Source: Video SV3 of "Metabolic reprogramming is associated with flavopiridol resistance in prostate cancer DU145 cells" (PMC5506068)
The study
The authors keep DU145 cells for a long time in 400 nM flavopiridol (FP), a pan-cyclin dependent kinase inhibitor, to obtain an FP-tolerant line (DU145FP), and compare it with the parental wild-type cells (DU145WT) in metabolism, cell cycle, motility, drug response and gene expression.

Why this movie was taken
It is the wound healing assay used to compare motility. Cells were grown to nearly 100% confluence in 60-mm dishes, the layer was scratched with a 10 µl pipette tip, and imaging began immediately. Left panel: DU145FP (routinely kept in 400 nM FP, unless specifically mentioned). Right panel: DU145WT. Transmitted-light images from a Canon DSLR on a laboratory-built live imaging system; no fluorescent marker is described, so colour tints report nothing. One picture every 3 min; 1 s of playback is stated to equal 25 min. No clock or scale bar is visible in the frames supplied. A black panel means no image is shown there, not a biological event.

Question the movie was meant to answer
How do cells of each line move into the scratch, and how does the gap width change over time in each?

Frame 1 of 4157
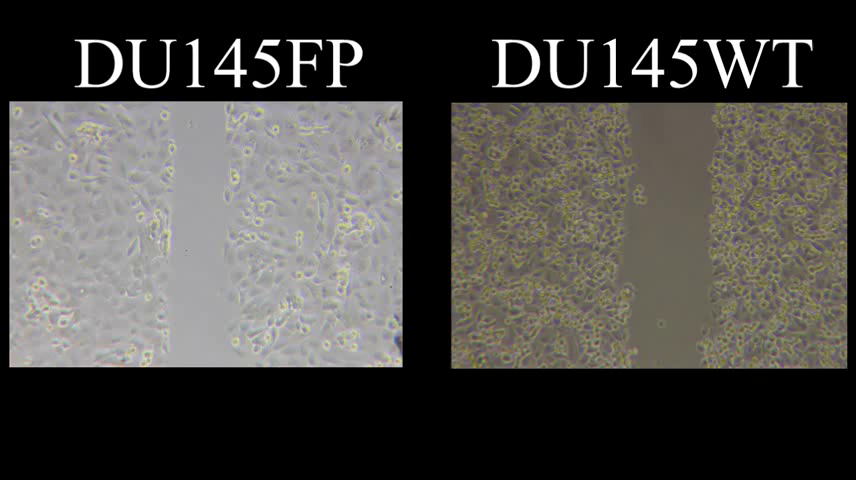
The system is two sheets of DU145 prostate cancer cells, an epithelial line, each just cut by a pipette tip so that cells that had neighbours on all sides now border bare dish. In other epithelial cultures, cells at such an edge respond by polarising: Rac and Arp2/3 drive actin into lamellipodia, integrins grip the substrate, and myosin pulls the cell body forward, while cadherin junctions can make followers move with leaders. Flavopiridol blocks cell-cycle CDKs and CDK9, which supports transcription, so the assay asks whether cells that have adapted to it migrate differently. Closure can also come from division and spreading, so gap width alone is not pure motility.

Both lines are still at the starting state, with clear gaps and no obvious broad protrusions into them. The DU145WT cells are tightly packed, small and bright-rimmed, and a small cluster lies in the gap, probably dislodged by the scratch. The DU145FP cells look flatter and more loosely packed, with scattered rounded cells that could be dividing, dying or poorly attached. The WT gap starts about one and a half times as wide if magnifications match, so speed of edge advance will be a fairer comparison than time to closure.

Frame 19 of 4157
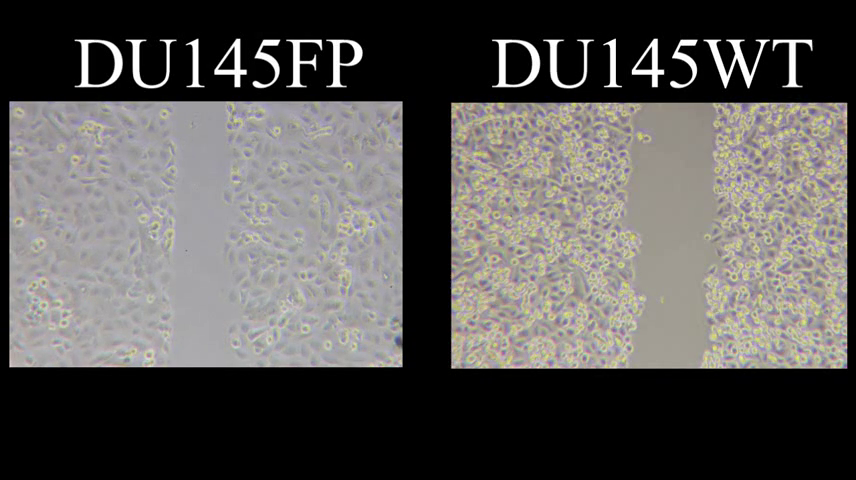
Neither sheet has visibly begun to close its wound, so the cells are still in the lag between injury and directed movement. At the stated playback speed, only about 20 minutes have passed, taking 24 frames per second, the rate that best fits the rhythm at which new pictures appear. In DU145WT, the cluster in the gap and the bumps along the wound edge shift together early on, which means the field was repositioned rather than that cells crawled. The gap is about as wide as before, and the rim cells stay compact, without clear broad lamellipodia; brighter illumination, not new rounding, probably explains their stronger rims.

DU145FP also keeps nearly the same gap, although a few bright, rounded rim cells look dimmer, perhaps because they are re-spreading. In other epithelia, calcium and ERK signals spread from a fresh cut within minutes, whereas edge polarisation and sustained advance usually take longer. Those signals may be active here but cannot be seen, so this interval does not yet distinguish the lines' motility.

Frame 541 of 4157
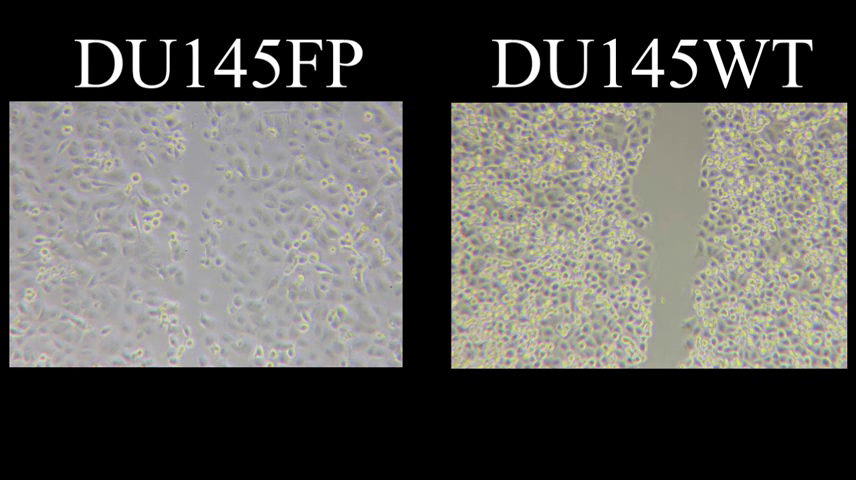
Both lines have now entered active migration, and the sheets advance over bare substrate at the same time: specks in each gap stay put while the margins move past them. At the stated playback rate, about 9 hours have passed. DU145FP narrows its gap to about a third of its starting width, fastest in the first two hours, whereas DU145WT closes roughly a third of its own. If magnifications match, the FP edges have also covered roughly 1.3 to 1.5 times as much ground, so FP's lead is not just its narrower scratch. The two FP margins share the work unequally, one supplying about 60% of the closure.

The DU145WT cells move as a packed front with a lagging bay, some rim cells flattening and losing their bright outlines, which fits cohesive, junction-coupled advance. The DU145FP cells enter more loosely, with occasional single rounded or elongated cells in the gap, suggesting weaker cell–cell coupling, though adhesion is not measured. Rac-driven protrusion and integrin traction probably power both. Lower crowding in DU145FP could also aid spreading, and division cannot be excluded in either line.

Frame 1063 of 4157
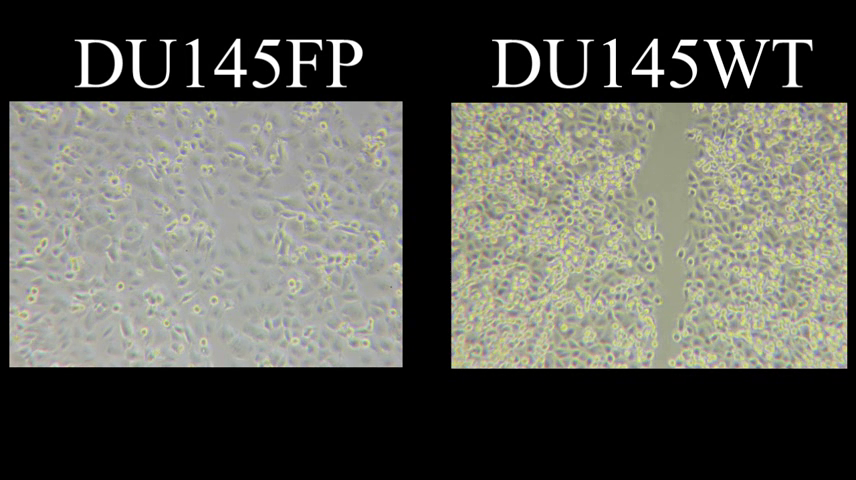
DU145FP has essentially healed its wound, while DU145WT is still closing. The two FP margins first met at scattered points, with single cells bridging the gap early in the interval, and no continuous bare lane remains. The flat, loosely spaced cells that cover the former gap have pale patches between them, so the FP cells probably closed it by crawling and spreading rather than by rebuilding a dense sheet. Division may contribute, but the rounded cells and pairs scattered through both lines do not establish it.

DU145WT keeps advancing gradually, from both sides, and its gap loses a further third to half of its width along most of its length. The bay cells on one side barely move, so the opposite margin does most of the closing there. Unequal traction or poor local spreading could explain this. Some WT rim cells now elongate or protrude singly, so my earlier picture of a tightly coupled front needs softening. FP's earlier closure still partly reflects its narrower scratch.

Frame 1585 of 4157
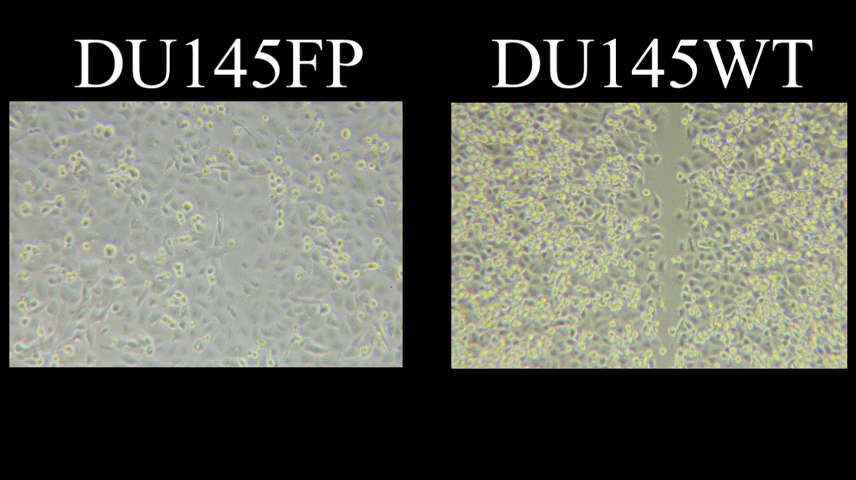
DU145WT keeps closing its wound without healing it: over roughly another 9 hours, the widest stretch beside the bay loses about a third of its remaining width and the already narrow stretch farther along about half. The bay cells that barely moved before now advance and largely straighten the margin, while the opposite rim creeps forward less there. Their delay was therefore temporary, which argues against a permanently non-adhesive patch and fits late polarisation or spreading.

Behind the advancing rim, WT cells become uneven, with flattened cells opening lanes between clumps of compact, bright-rimmed ones. Probably, rim movement relieves crowding and lets followers spread, so tissue reorganisation extends beyond the first row. The clumped cells could be crowded, poorly attached or dividing.

DU145FP stays closed. Its flat cells still change neighbours and some elongate across the former gap, so closure has not frozen the sheet. With no free edge left, this movement no longer measures wound-directed speed.

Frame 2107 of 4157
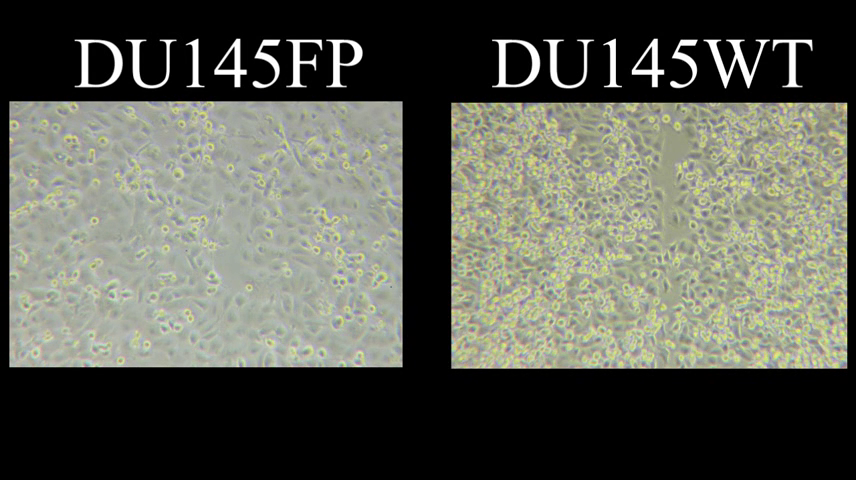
DU145WT now passes from two facing fronts to local contact. Over roughly another 9 hours, to about 37 since wounding, rim cells cross the lower half of the wound singly and in small groups. Late in the interval they bridge it, leaving a small pocket below and an open lane above that narrows along most of its length but hardly at its far end. Where opposing cells touch, contact inhibition and new cadherin junctions may quiet protrusion, but neither can be seen here.

Behind the rim, flat WT cells occupy more area, many elongated toward the wound, while compact bright-rimmed cells thin into strings and clumps. This supports my earlier idea that crowding is relieved well behind the first row, probably as followers spread and are drawn forward.

DU145FP remains closed, with cells still rearranging. A smooth pale patch now lies across the line of one former margin, partly on ground that cells held when the wound was made. It is therefore not simply unfilled wound: the cells there have spread very thin or moved apart behind the margin that advanced farther, and some bare dish may be exposed.

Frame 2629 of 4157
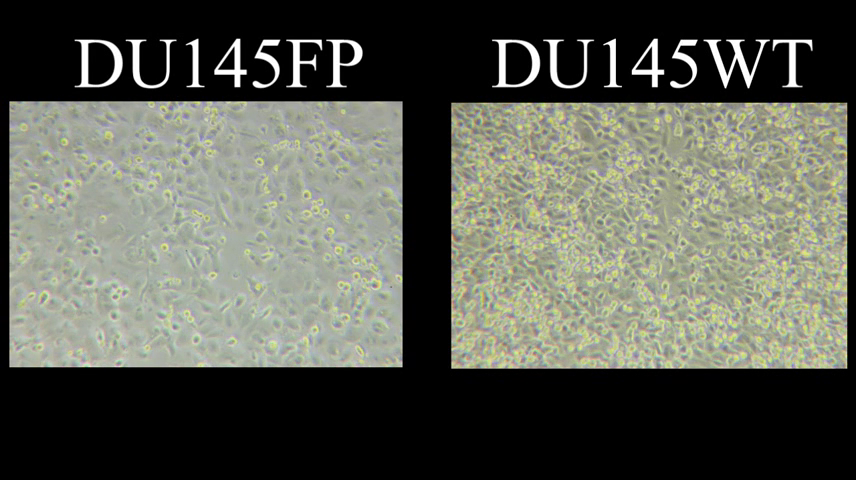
DU145WT now turns local contact into near-complete closure, about 46 hours after wounding at the stated playback rate. Elongated rim cells first enter the upper lane that had been slowest to close, then join across it, splitting it into shrinking pockets. Only small smooth patches remain, which could be bare dish or very thin lamellae. Closure therefore proceeds from bridges outward; protrusion and traction by individual spread cells probably finish it, with no sign of a contracting rim.

Well behind the former edge, WT cells still flatten and elongate, many pointing toward the wound, while compact bright-rimmed cells persist in shifting clumps. Spreading thus continues even as the free edge disappears, perhaps because followers are still relieving the original crowding. Division could also add cells, but I cannot follow any clear mitosis.

DU145FP stays closed and motile: spindle-shaped cells change position within the former gap, and the sheet's pale areas, including the patch along one old margin, still do not fill with densely packed cells. With WT almost healed, gap width now says little about either line's speed.

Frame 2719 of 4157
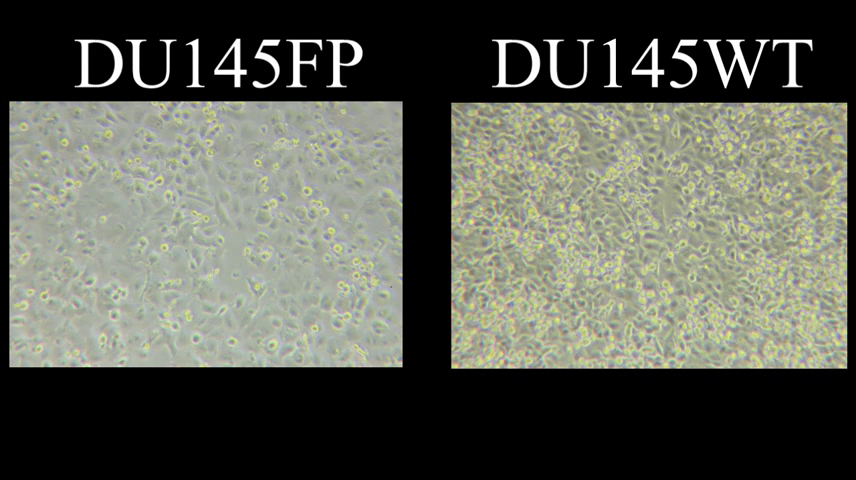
Both sheets stay essentially healed, and the cells only make local adjustments over roughly 95 minutes, far less time than the recent intervals covered. In DU145WT, the largest smooth patch left in the former wound persists almost unchanged, so it is either a slowly filling pocket or an already very flat cell. The cells around it shift and reshape slightly, without a coordinated advance; a small sideways step of the whole WT field late on is repositioning, not migration.

Many compact, bright-rimmed WT cells behind the old edge remain round in the same clumps throughout. Mitotic rounding in cultured cells often lasts about an hour or less, so most of these cells are probably crowded or weakly attached rather than dividing, although delayed mitosis cannot be excluded.

DU145FP keeps its sparse, flat arrangement. Spindle-shaped cells in the former gap move little, while a few rounded cells well away from it form a more conspicuous loose group. Rounding, brief detachment or local crawling could each explain this, and none of them bears on closure speed.

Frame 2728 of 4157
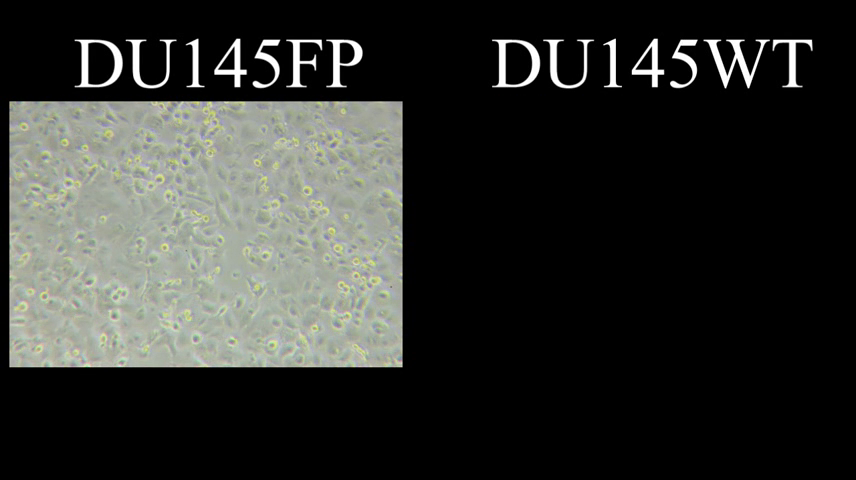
The wild-type record stops here, so the black panel says nothing about those cells' fate. When last shown, about 47 hours after wounding, DU145WT had bridged its wound almost everywhere but still held the same small smooth patch. Full cover is therefore not established for this line, and any later wild-type filling, division or death goes unseen.

DU145FP changes little over these 9 or so minutes. The spindle-shaped cells in its former gap keep their places, and the loose group of rounded cells farther out shifts only slightly. That is expected: crawling epithelial cells usually need tens of minutes to move a body length, so this interval is too short to show a change in motility. Without a free edge, the FP cells can still report rearrangement, rounding or division from here on, but not wound-closure speed, and there is no longer a simultaneous wild-type comparison.

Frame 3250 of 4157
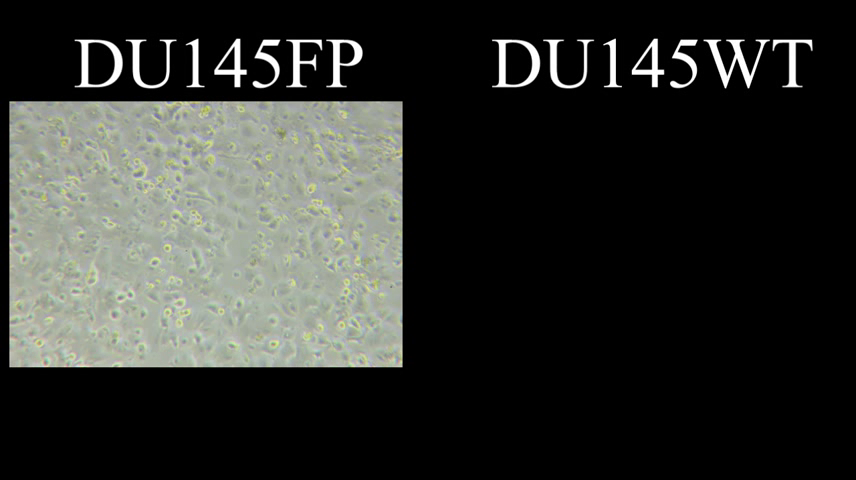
DU145FP now holds a closed but slowly turning-over sheet, and over roughly another 9 hours a few cells appear to die within it. Away from the former gap, a clump of bubbly, irregular cells breaks into separate pieces, while an already granular cell touching it darkens into a compact remnant that stays put and seems to take in one of the pieces. Nearer the former gap, another cell swells and rounds, then loses its smooth outline, and similar dark grains appear among the loose rounded group. Blebbing and collapse fit apoptosis or secondary necrosis, but no death marker is used. Flavopiridol can lower short-lived survival proteins such as Mcl-1 through CDK9, though nutrient depletion or long imaging could also be responsible.

Several bright rounded cells remain nearly in place throughout, too long for ordinary mitosis, so they are more probably weakly attached, arrested or dying. Neighbours still shift and elongate, yet the smooth patch along the old margin remains sparse; no clear burst of division refills the sheet.

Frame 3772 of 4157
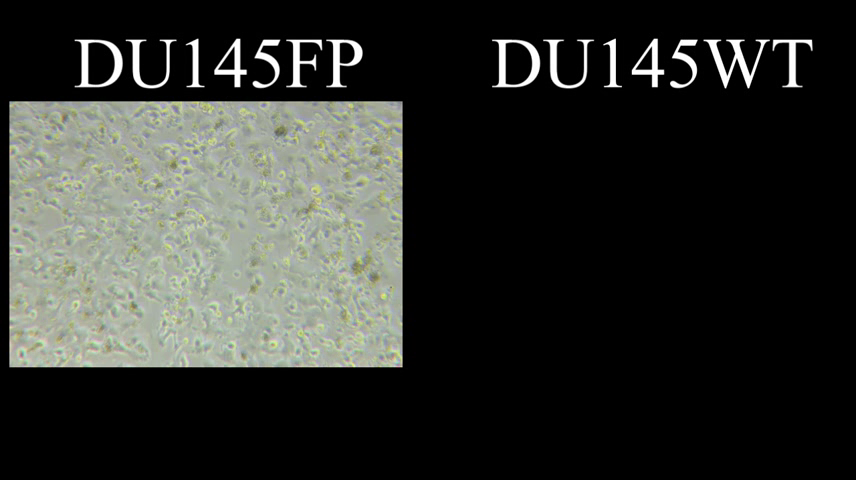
DU145FP shifts from scattered loss to apparent death and retraction across much of the sheet, by about 66 hours after wounding. Early on, most cells keep their outlines, although a conspicuous bright, tapered cell well outside the former gap breaks into an irregular cluster. From mid-interval, dark granular clumps multiply and enlarge on both sides, from one or two to more than twenty, while many long-lasting rounded cells lose their bright rims. That strengthens my reading of death, and "a few cells" no longer describes its extent.

Surviving neighbours look narrower and more ragged, with smooth clearings widening between some of them. Falling adhesion and actomyosin contraction probably pull spread cells inward, while dying cells fragment and their debris sticks together. The smooth patch along the old margin remains unfilled.

Because this line tolerates flavopiridol, exhausted or acidified medium, evaporation or imaging stress are at least as plausible as drug toxicity. Without WT cells to compare, the cause stays open, and none of this measures motility.

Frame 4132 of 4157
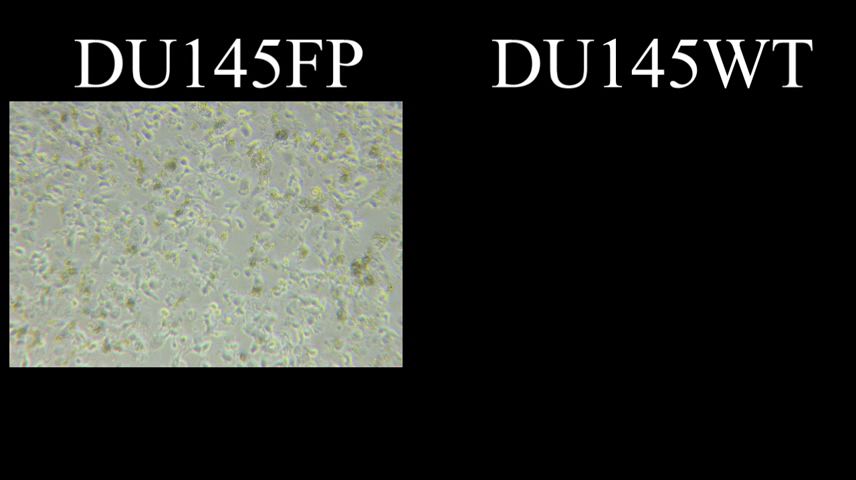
DU145FP continues to deteriorate over roughly 6 hours, to about 72 hours after wounding, and the cells now mostly collapse in place. Dark granular clumps keep their positions but go on accumulating, their total area rising by about 60%, mostly in the first four hours, and then levelling off; the wave of visible breakdown therefore slows toward the end, perhaps because few intact cells are left to break down there. Near the former gap, a large rounded cell gradually becomes bubbly and loses its smooth outline, and below it a flat area breaks up into fine grains from mid-interval, which fits blebbing and fragmentation of dying cells.

Many remaining cells shrink into narrow, curled or ragged shapes, and the bare-looking clearings between them persist. Some still change shape, but few travel far and none visibly refill the clearings. Failing ATP supply or loss of integrin adhesion could stop lamellipodia from spreading while residual actomyosin tension pulls cells inward; neither is measured. Viability cannot be judged by shape alone, and the cause of the decline remains open.

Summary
A scratch gives confluent epithelial cells a free edge. In other epithelia, rim cells then extend Rac-driven lamellipodia, grip through integrins and pull followers along; none of these molecules is seen here. Times follow the stated playback rate at 24 frames per second, which the rhythm of new pictures fits best and which makes the film about 72 hours long.

Neither line moves visibly in the first 20 minutes. By 9 hours both advance, DU145FP as loose, flat cells and DU145WT as a denser front with a lagging bay. FP cells bridge their narrower wound by about 18 hours, leaving sparse areas. WT cells cross later: the bay catches up by about 27 hours, single cells and small groups bridge the lower wound by 37, and closure is nearly complete at 46. The WT record ends at about 47 hours. FP cells keep rearranging, then many apparently die and retract, most clearly between 56 and 66 hours, with cause unknown.

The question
The movie answers this partly. Both lines close by active advance from the two margins, then bridging. DU145FP narrows to about a third of its starting gap by frame 541 and is essentially closed by 1063. DU145WT closes about a third by 541, roughly 60% by 1063, about three-quarters or more by 1585, and nearly all by 2629. FP's gap began about 70% as wide, which explains part of its lead. If magnifications match, its edges also covered roughly 1.3 to 1.5 times as much ground by frame 541, so a speed advantage of that order is visible in this field. One field per line, unequal density, no scale bar and possible division prevent a firm motility comparison. Frames after 1063 cannot measure FP closure speed.

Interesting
First, WT cells far behind the rim flatten and elongate while compact clumps persist. Migration may relieve crowding deep in the sheet, though slow spreading in culture could do the same. I am sure of the shape change, only moderately of the link. Tracking nuclei and cell area against distance from the wound, with an unwounded control, would test it.

Second, FP cells cover their wound sparsely, and a smooth patch develops across one old margin, partly on ground that cells first occupied, and never refills. The sheet may thus have closed by spreading and thinning behind the margin that advanced farther, with little proliferation or weak cell–cell coupling. I am confident of the patch's place, moderately of the cause; density differed from the start. Density-matched scratches with EdU, membrane label and E-cadherin staining, with and without flavopiridol, would separate these.

Third, FP cells bleb, fragment and retract late, and dark remnants multiply before levelling off. I am fairly confident of death, but not of its cause: drug toxicity, exhausted medium or imaging stress. Flavopiridol-surviving DU145 cells are reported to be kept at the same dose for many months without noticeable change in growth or shape [PMC6967410], which makes the drug alone less likely. Caspase and membrane-integrity dyes could be compared across refreshed medium, drug withdrawal, unimaged dishes and WT cells imaged equally long.

